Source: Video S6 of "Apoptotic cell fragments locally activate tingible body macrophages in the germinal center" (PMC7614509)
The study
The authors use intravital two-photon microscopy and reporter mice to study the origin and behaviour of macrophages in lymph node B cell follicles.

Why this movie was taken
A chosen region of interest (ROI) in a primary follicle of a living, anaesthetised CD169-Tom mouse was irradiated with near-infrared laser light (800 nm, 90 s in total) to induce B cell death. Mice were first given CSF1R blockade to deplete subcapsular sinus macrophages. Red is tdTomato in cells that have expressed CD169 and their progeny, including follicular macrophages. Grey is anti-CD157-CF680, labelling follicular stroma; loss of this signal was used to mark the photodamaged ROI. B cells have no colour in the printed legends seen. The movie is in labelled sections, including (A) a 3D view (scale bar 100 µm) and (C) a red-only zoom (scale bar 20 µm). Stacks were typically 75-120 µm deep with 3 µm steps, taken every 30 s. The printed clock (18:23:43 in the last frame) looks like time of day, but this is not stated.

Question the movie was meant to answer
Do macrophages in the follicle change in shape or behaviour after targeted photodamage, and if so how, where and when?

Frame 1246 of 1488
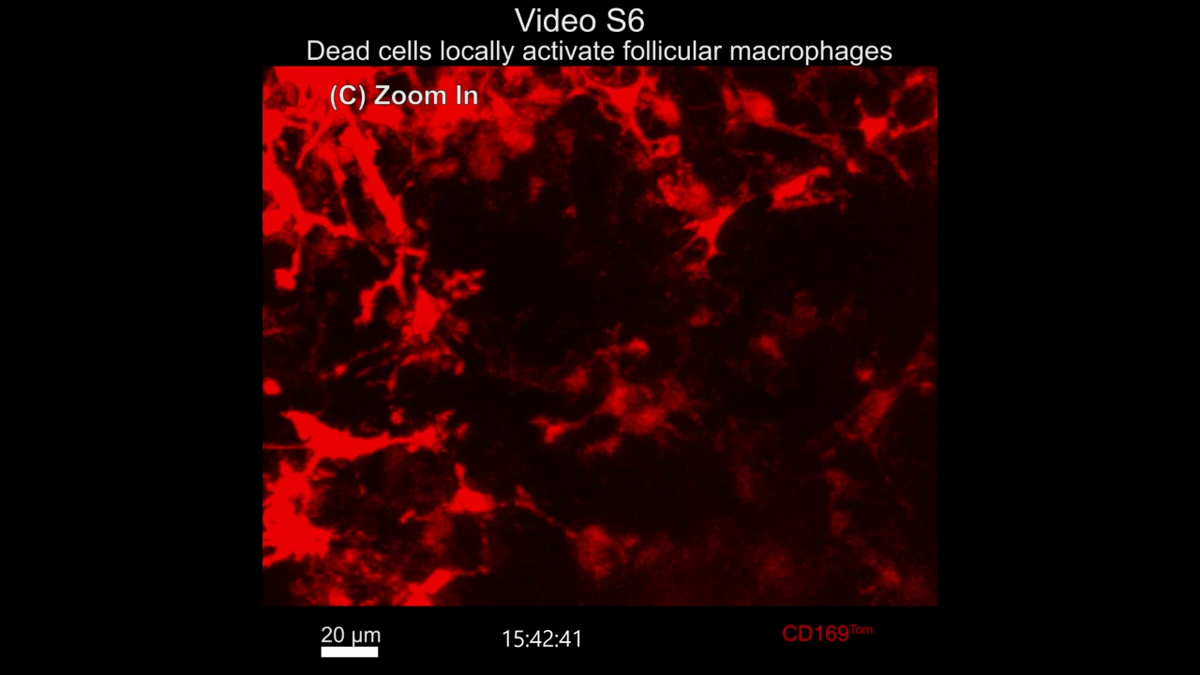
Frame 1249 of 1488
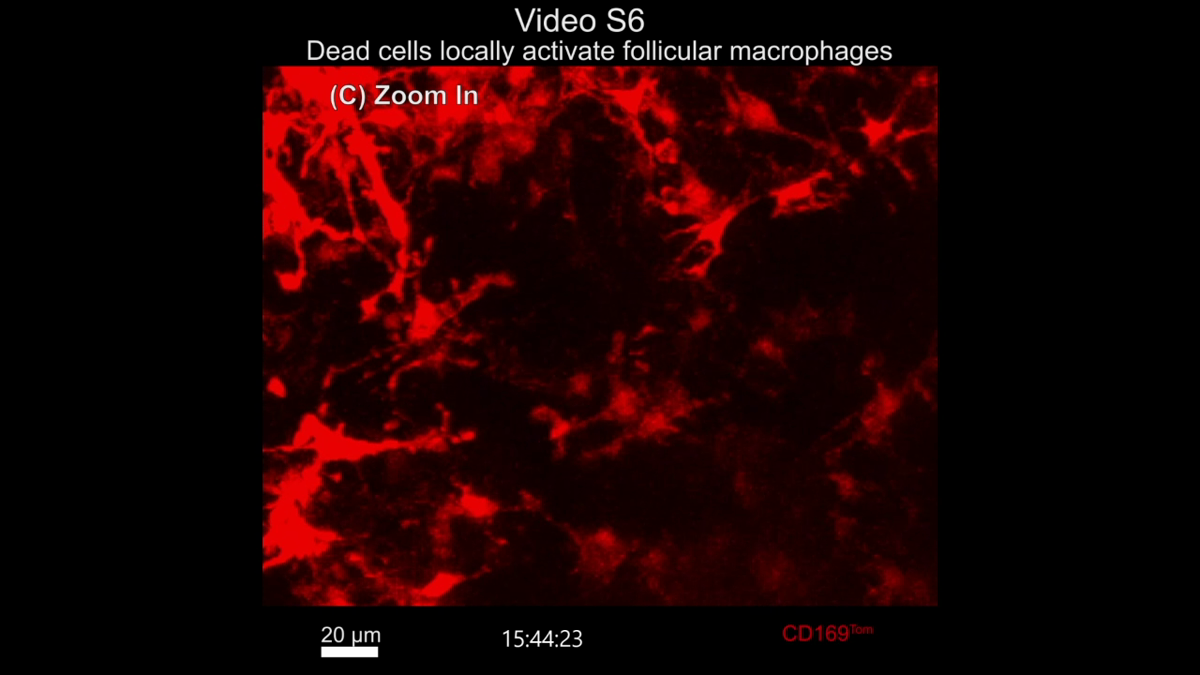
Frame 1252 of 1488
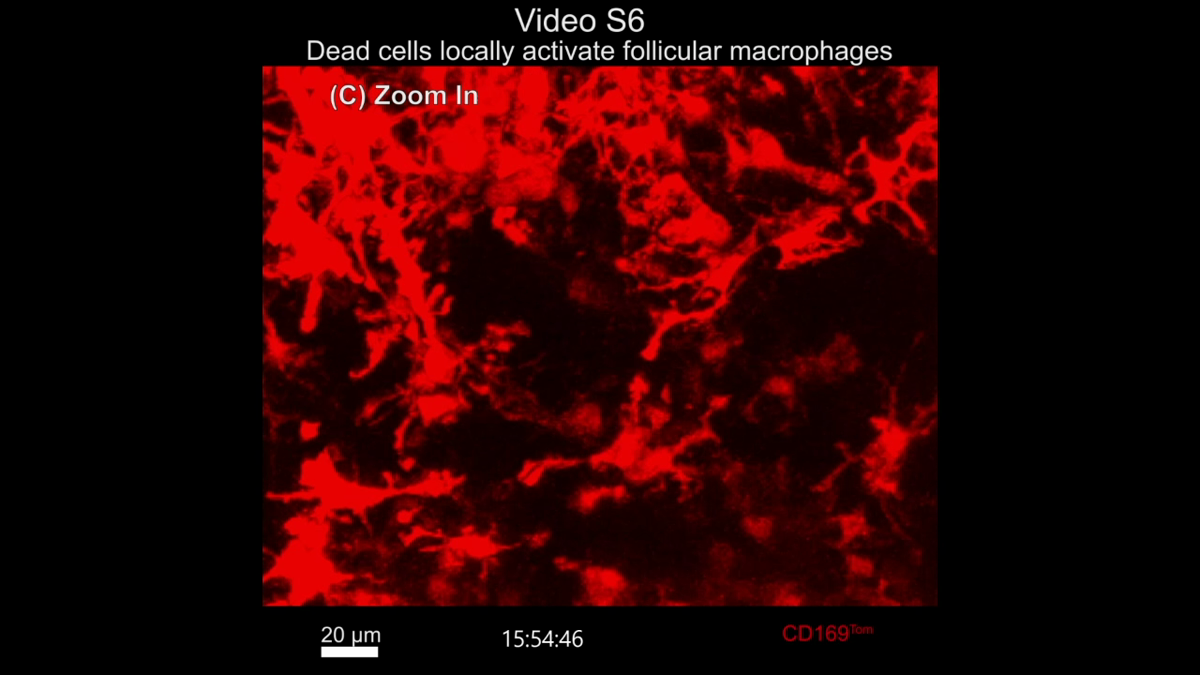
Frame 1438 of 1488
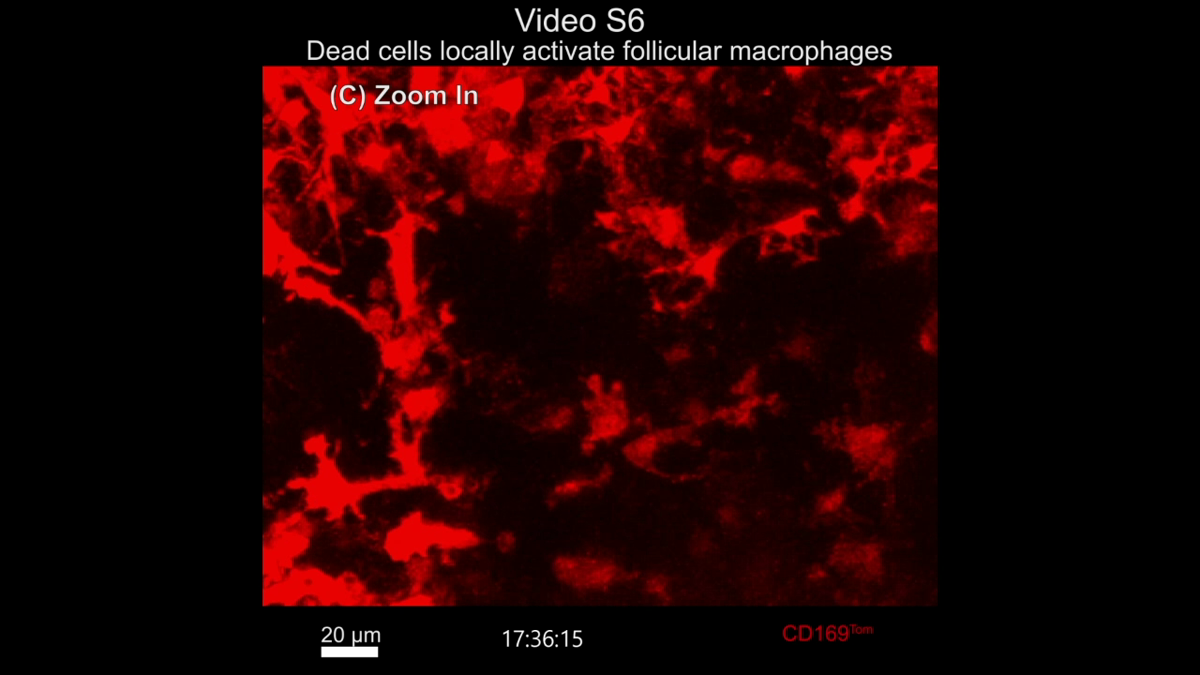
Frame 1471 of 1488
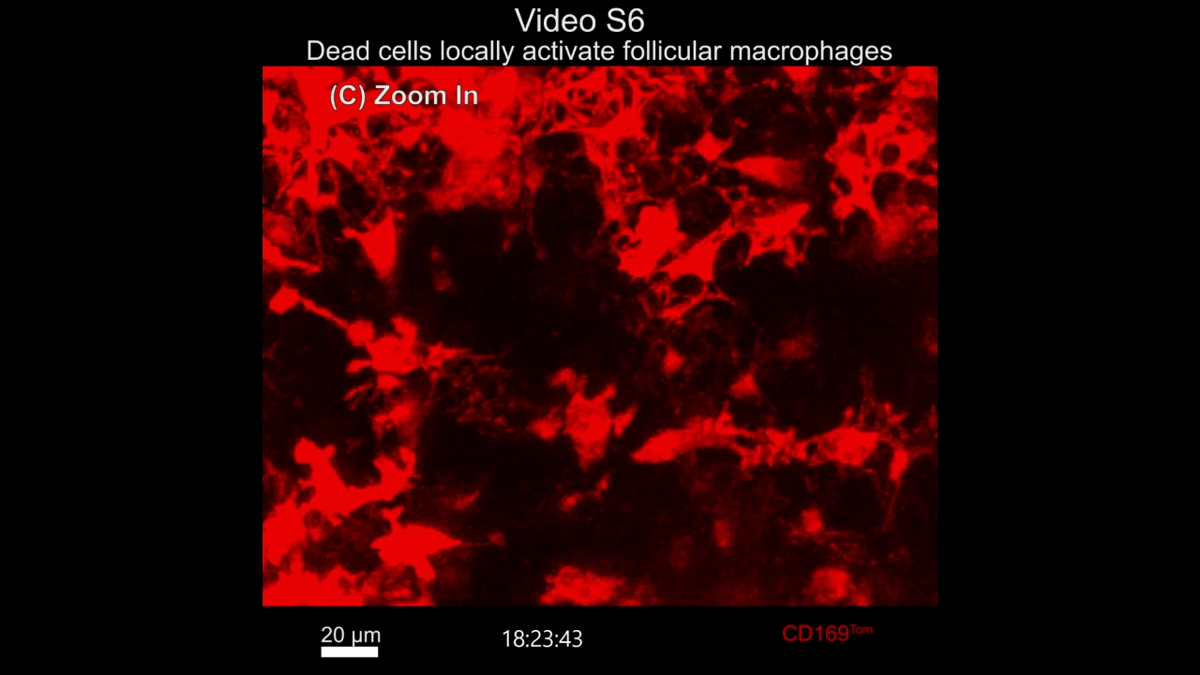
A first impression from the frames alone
Bordering macrophages probe the lesion in turn, and each probe withdraws while the core stays unoccupied. Seen: the star-shaped cell holds an inward arm of about 30 µm around 15:44–16:05. An upper-border process enters from about 15:56 and is a stub by 16:22. A far-side process enters from about 17:00 and draws back by 17:23. A lower-border arm extends at about 18:00–18:06 and shortens by 18:23. Cell bodies stay outside and the core never fills. Established: in other tissues, resident macrophages often send lasting projections to a microlesion or cloak it. Inference: these follicular cells may sample and let go, either because local debris is used up or because contact with a neighbour's process ends the attempt. Independent random cycles could look the same.

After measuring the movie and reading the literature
Macrophage arms enter a laser wound, then withdraw
In one movie, three macrophages around a small laser-damaged spot in a living lymph node each sent an arm into it (the deepest about 33 µm) and drew it back, but they did not clearly take turns, and an arm entered and left the same spot before the laser too.

The tests this finding most needs cannot be run: there is no sham ROI, no label for dead cells, no single depth slices, and three usable entries in one ROI of one mouse are too few to test ordering. The best available control came out against a damage-specific reading: an upper-border arm lies in the same box at 13:56, before the laser, and is gone by 14:12.

What is seen after the laser is real but narrower than described. The zoom is five recordings spliced together, with fading signal and a 15-16 µm tissue jump. After registration and brightness scaling, 3 of the 4 named probes enter the box and all 3 withdraw. The star-shaped cell's arm is inside at 15:44-16:04 and again at 16:13-16:14. The upper-border arm peaks at 16:14 and is gone by 16:19. The far-side arm reaches 33 µm past the edge at 17:16 and falls back to about 13 µm by 17:29. The last two peak and shorten within continuous recordings. The fourth hardly touches the box.

"In turn" fails: the first two arms are inside together. The core is reached by tips, which cover 16-19% of it. Cell bodies stay out, but the box was almost empty of macrophage signal beforehand.

Mean occupancy does not rise (0.030 after, 0.036 before), clear entries are no more frequent, and fluctuation rises less than in most windows of the field. Deep entries look commoner in 2 of 4 post-laser blocks, but this rests on a few arms and weakens at some settings.

Why the arms withdraw is untested. In 1 of 3 arms a tip loop is followed by an 8-10 µm ring at the base as the arm shortens. This could be a captured dead cell. Against that, smaller hollows were already there, a deep hollow occurred near the star cell before the laser, no continuous track was obtained, and frames are over three minutes apart.

The paper already reports processes reaching into the ROI, marks the far-side one in the movie, and plots shorter processes and more vacuoles in Figure 7D-E. I found no description of the withdrawals. Zebrafish microglia are the nearest opened case: cups at branch tips, carried to the body, with about 40% aborted. Corneal macrophages hold arms towards laser damage, a contrast worth testing.

I judge this ordinary surveillance cycling, possibly with one capture.

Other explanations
(a) Capture and return: the arm withdraws because it carries a corpse. For: tip loops (2 of 3), base ring (1 of 3), and Figure 7C/E vacuoles rising near the ROI. Against: no cargo label, earlier smaller hollows, a deep hollow before the laser. 0.25 for the far-side event; compatible with cycling.
(b) Sample and let go because debris is used up. For: ROI nearly empty after 17:29. Against: also nearly empty 16:19-16:38 and then entered again; debris unlabelled. 0.1.
(c) Contact with a neighbour ends each attempt. For: entries from different borders. Against: star-cell and upper arms overlap 15:56-16:14; contact was not measured. 0.05.
(d) Splice, gain or focus artefact. For: episodes sit next to joins; signal dims before 16:38 and 17:39. Against: probes 2 and 3 peak and shorten within continuous blocks after scaling. 0.1 for those withdrawals; substantial for start times.
(e) Tips leave the displayed depth slab. For: only projections are available, no depth check possible. Against: stepwise visible shortening. 0.1.

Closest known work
Nearest: PMC9674339 (opened; zebrafish microglia). Phagosomes form at tips of branches averaging 20 µm and are carried to the body; about 60% of cups close, about 40% abort. Same: tip cup, then withdrawal. Differs: organism, tissue, no laser, labelled corpses.
PMC7614509 (source, opened): same cells; reaching in, vacuoles and shortening reported.
PMC9939765 (opened; corneal macrophages, laser microdamage): short cycling without damage; after damage, projections up to 30 µm that plateau by 30-40 min. Differs: those arms are sustained, these withdraw.
Uderhardt 2019 (cloaking): only as a cited title, not opened. PMC4553390: abstract only.
Left as new: only the description that 3 of 3 arms entering this one ROI withdrew within the movie.

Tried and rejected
Fixed screen ROI: rejected, tissue jumps 15-16 µm. Raw thresholds: replaced by scaled ones for sector and block comparisons. Turn-taking: rejected, overlapping entries and only three events. Fourth probe as an entry: rejected, occupancy at most 0.016. Increased occupancy or entry rate after the laser: not found. Increased deep-core entry: seen at the main setting in 2 of 4 post-laser blocks, but unstable across settings. Hollow detection: no continuous tip-to-base track, and a deep hollow before the laser. Sham windows: the non-overlapping low-signal ones lie mainly on the dim far side and differ in macrophage density, so a weak control. Not run: ring frequency across the whole field; contact between tips.

